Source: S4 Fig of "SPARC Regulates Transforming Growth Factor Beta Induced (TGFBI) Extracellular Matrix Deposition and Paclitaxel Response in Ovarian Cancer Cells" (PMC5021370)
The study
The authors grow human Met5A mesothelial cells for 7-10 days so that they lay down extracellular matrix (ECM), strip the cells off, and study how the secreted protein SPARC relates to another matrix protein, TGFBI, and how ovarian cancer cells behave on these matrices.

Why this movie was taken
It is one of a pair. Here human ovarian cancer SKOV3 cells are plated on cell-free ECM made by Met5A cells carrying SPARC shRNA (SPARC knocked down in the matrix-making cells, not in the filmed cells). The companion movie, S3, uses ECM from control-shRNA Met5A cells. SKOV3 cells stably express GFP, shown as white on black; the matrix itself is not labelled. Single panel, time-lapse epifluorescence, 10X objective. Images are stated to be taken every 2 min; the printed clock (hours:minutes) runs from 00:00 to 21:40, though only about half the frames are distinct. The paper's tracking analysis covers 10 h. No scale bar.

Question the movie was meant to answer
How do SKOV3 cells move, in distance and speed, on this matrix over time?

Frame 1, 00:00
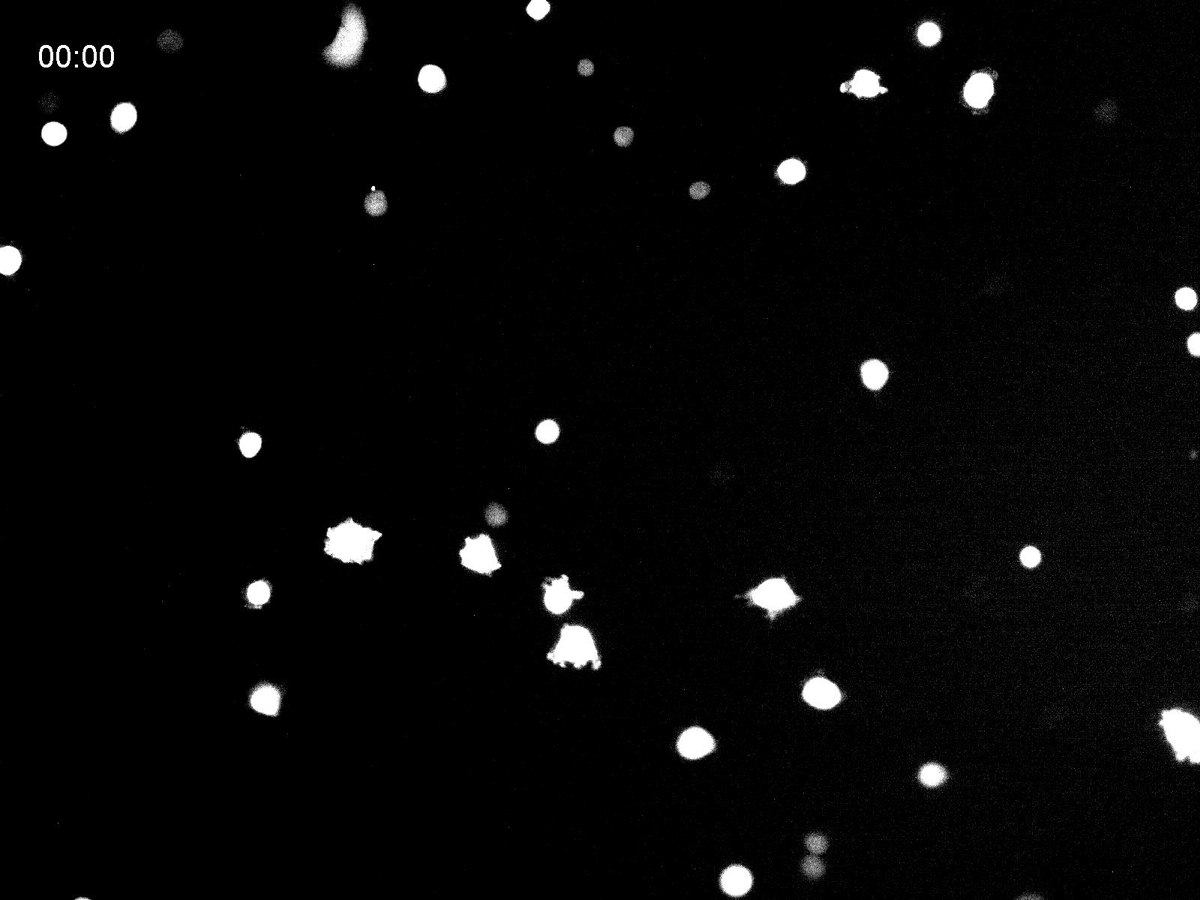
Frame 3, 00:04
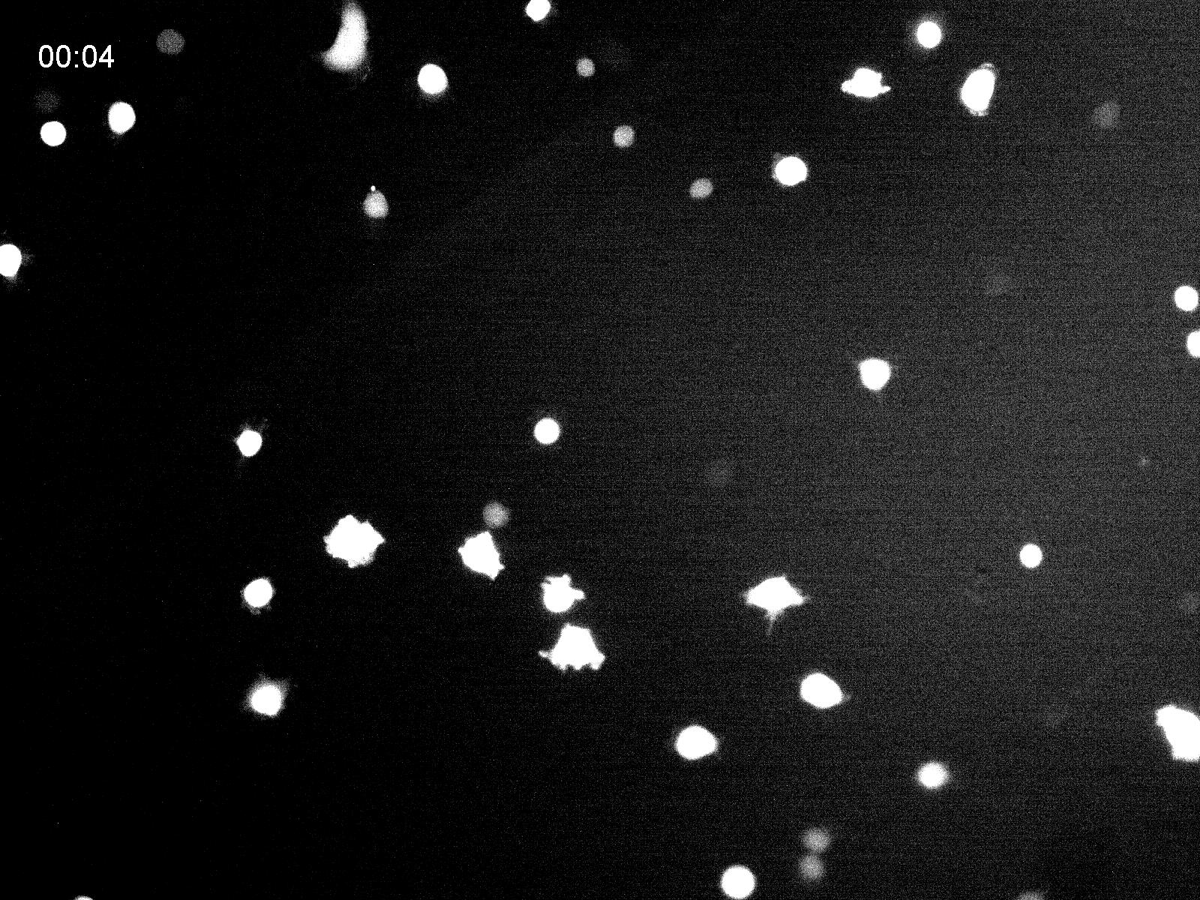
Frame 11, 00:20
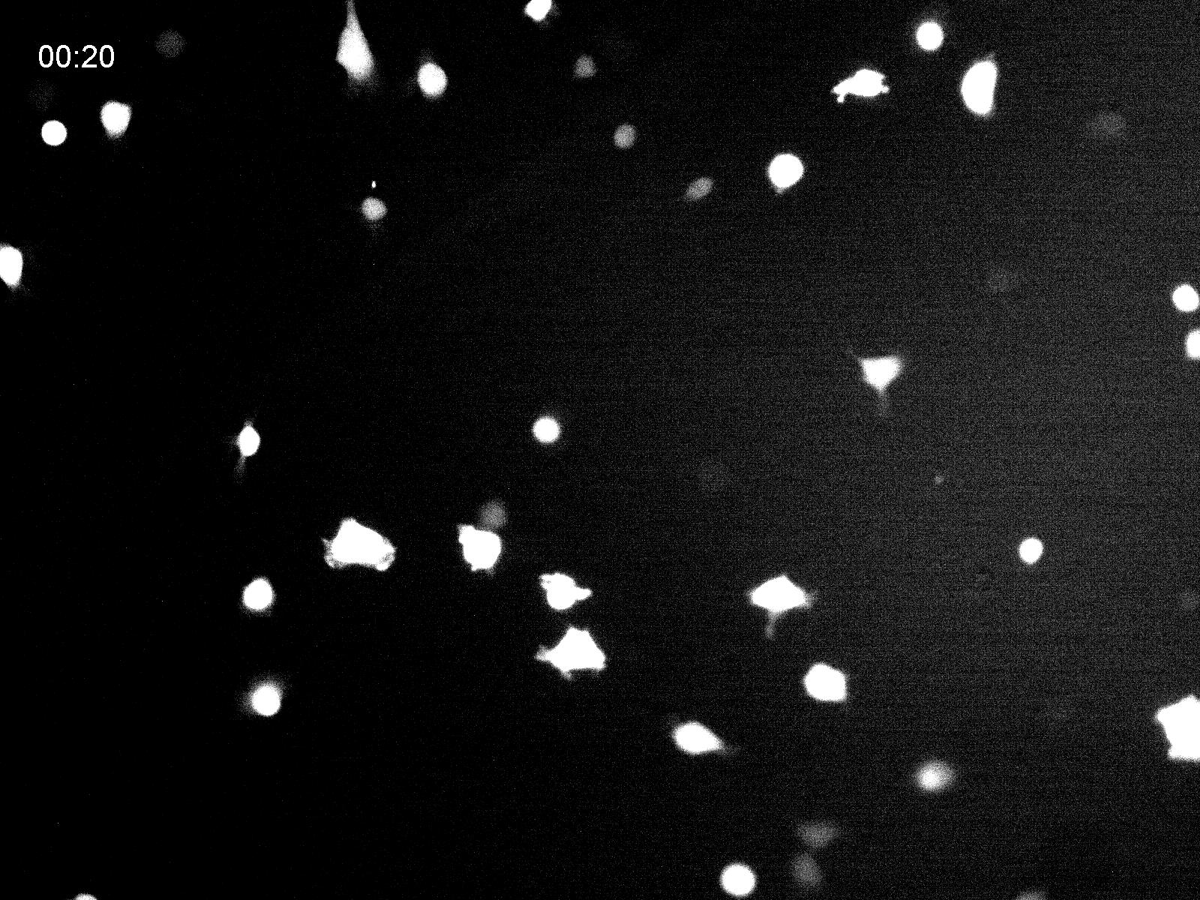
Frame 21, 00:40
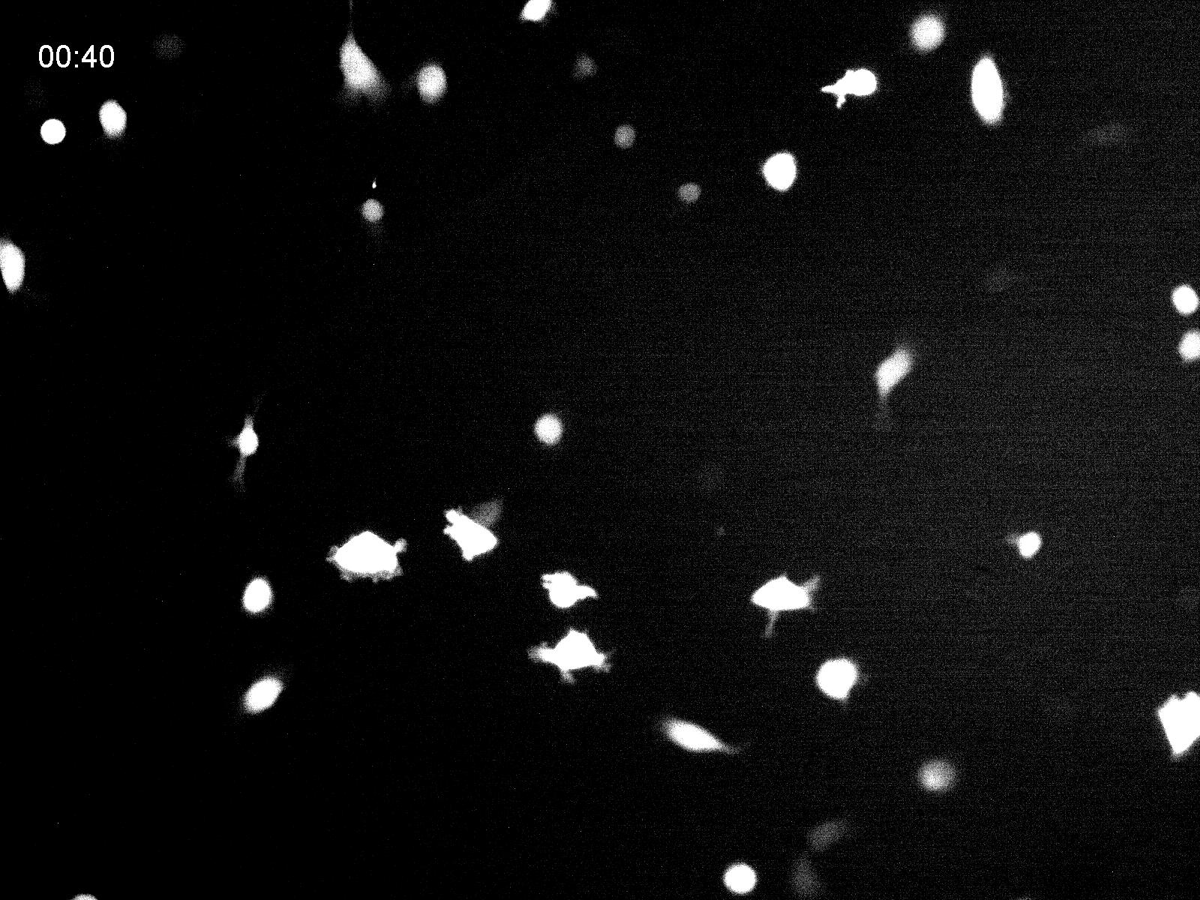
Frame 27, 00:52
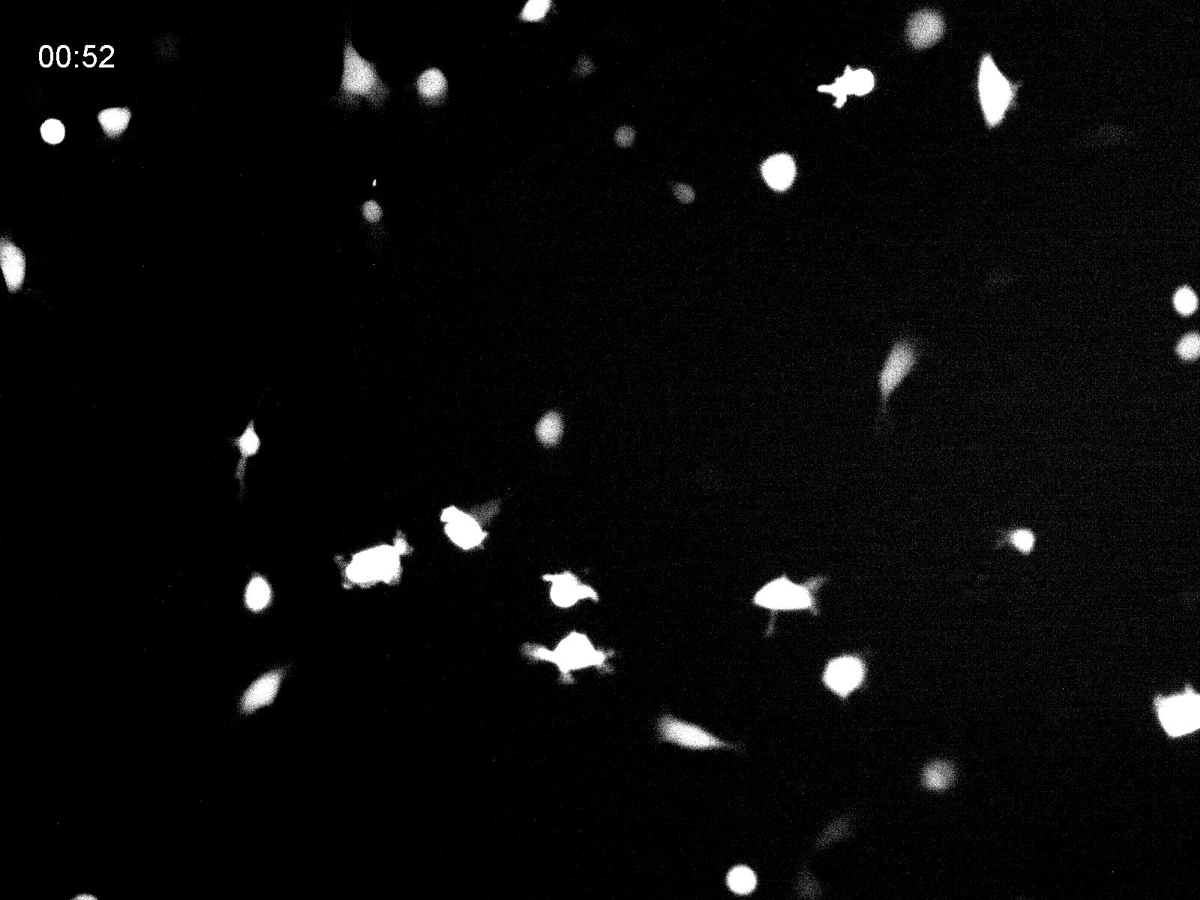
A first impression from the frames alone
A dim cell descends almost steadily toward a round cell, stops beside it and stays there. The uppermost compact cell of the left column can be followed as it dims and moves down the column by roughly seven cell diameters over about 12 h, at a fairly even pace. It stops next to the lower-left round cell and remains there to the end. This is one of the longest and straightest routes in the movie, and the notes mention only its early steps. The cell below it moved down the same corridor first. A shared matrix fibre, a trail left by the first cell, or attraction to the round cell could explain it. The path is seen, but identity is less secure during dim intervals; the cause is inferred.

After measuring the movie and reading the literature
One cancer cell retraces a neighbour's downward path
In one movie, a single ovarian cancer cell crept down the dish for about ten hours, ran for about four cell widths over ground a neighbour had already crossed, and parked next to a motionless round cell; neither the shared path nor the stop could be shown to exceed chance.

What cannot be tested comes first: the matrix is unlabelled, so no fibre or trail can be seen, and this is one event in one movie. The field-wide tests did not support a guiding cue here.

The observation itself holds. The top cell of the left column (A) sits for about two hours, crawls down for about ten, and comes to rest beside the round cell C, where it stays. The kymograph gives one band, and a tracker with C masked never loses A, though its signal is very faint at times. A covers about 235 px, ten of its own diameters, with straightness 0.86 over 12 h. The pace is uneven, and the dimming rises and falls, probably with focus. C, fixed to about 1 px after 5 h, excludes drift.

The middle cell B used the lower corridor first. It set off at about 6 h, slowed near C, slid past and left below it. A later ran over 80-110 px of B's ground, 2-11 px from B's line, sharing a leftward bend. Taken alone this is rare, 0.1-1.4% of rotated versions of A, but 0-12.5% if A's heading is roughly kept.

Across the movie there is 1 such pair, with 0.7-0.8 expected, and a best pair this good arises in 10-19% of rotated fields. The control has 12 against about 8, P=0.05-0.08, a lean in favour of path sharing that fragmented tracks cannot settle.

The stop is also undecided. Of cells that ran and then stopped, 2 of 5 here (A included) were within 45 px of another cell, against 0.7 expected; in control 3 of 10, against 3.1. General slowing does not explain A's stop, because the field had slowed hours earlier. Yet B, the other cell to reach C, walked on. A trail from B cannot explain A's first hours, since A left before B did.

The source paper draws these routes. S2b Fig, SPARC shRNA panel, holds A's S-shaped line and B's line running past C at matching coordinates, ending near 10.7-11 h. The passages read do not discuss route sharing, and A's parking falls after that window. Trail following by cancer cells is established elsewhere with labelled trails.

Verdict: a real single event, mostly already plotted, cause open. Chance plus persistence leads (about 55%), then a fibre (20%), a trail (15%) and attraction (10%); the weights are judgement.

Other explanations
1. Shared fixed matrix cue, fibre or groove (about 20%). FOR: two cells share a bend and corridor; pair-specific rotation test. AGAINST: matrix unlabelled here; no field-wide excess in this movie (1 pair, 0.7-0.8 expected); B left the corridor below C and curved far left. Fig 1d shows fine, mesh-like fibronectin and few TGFBI foci after SPARC knockdown, with no long aligned bundles evident to me; different fields.
2. Trail left by B and followed by A (about 15%). FOR: B went first in the shared part; cancer cells follow trails elsewhere. AGAINST: A set off at about 2 h, before B did at about 6 h, over ground B had not visited, so a trail can explain at most the last 80-110 px; no trail visible.
3. Attraction or stopping at C (about 10%). FOR: A halted beside C, with an extension toward it, and not in step with the field's slowing; B slowed from about 23 to 15 px/h near C and lingered at its edge; 2 of 5 stops near cells here. AGAINST: B, 1 of the 2 cells reaching C, went on; control 3 of 10 equals chance; neighbours at 25-45 px are common (27% of late detections here, 25% in control).
4. Artefact: drift excluded after 5 h by C; no identical adjacent kept frames; saturation affects size and brightness, not the route. Two cells joined at a dim moment is possible but unsupported.

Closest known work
Nearest: PMC9091308 (opened): MCF10CA breast cancer follower cells use leaders' hyaluronan and vesicle trails; reduced by hyaluronidase. Same form (follower on leader's trajectory); differs in cell type, substrate, labelled trails and statistics.
PMC7190671 (opened): HT1080 cells move toward and along exosome trails in 2D and 3D; n=186 cells in 2D. Same idea, different cells.
PMC8257581 (opened): MDCK cells leave fibronectin/laminin footprints that shape later paths; patterned substrates.
PMC10431708 (opened): MDA-MB-231 cells follow tubular tracks left by fibroblasts; another cell type makes the trail.
PMC7352517 (search abstract only): collagen fibre morphology and ovarian cancer cell migration on fabricated scaffolds.
PMC5021370 (source): draws both tracks, makes no claim about shared routes.
Left as new: only the parking beside C after the plotted window, in one cell, plus one undiscussed SKOV3 path overlap.

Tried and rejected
- First tracker jumped from B and A onto bright C; replaced by one with C masked.
- "Steady dimming": rejected, brightness rises and falls.
- Common downward drift: rejected; in the long-track set 12 end higher and 5 lower, and C is fixed.
- "A stops because the whole field slows": my earlier argument, withdrawn; the field slowed hours before A did.
- Field-wide path sharing: none in main (P=0.52; 0.59 when kept in frame), borderline in control (0.08; 0.05). Power is limited: fragmented tracks, more so in the crowded control. The measure does recover a built-in follower (B delayed 1 h: 299 px).
- Run-then-stop test: 5 and 10 events, too few to decide; several control events have high expected values (0.49-0.73) from noisy detections.
- B's identity after about frame 431 and its late return toward C: plausible, not relied on.

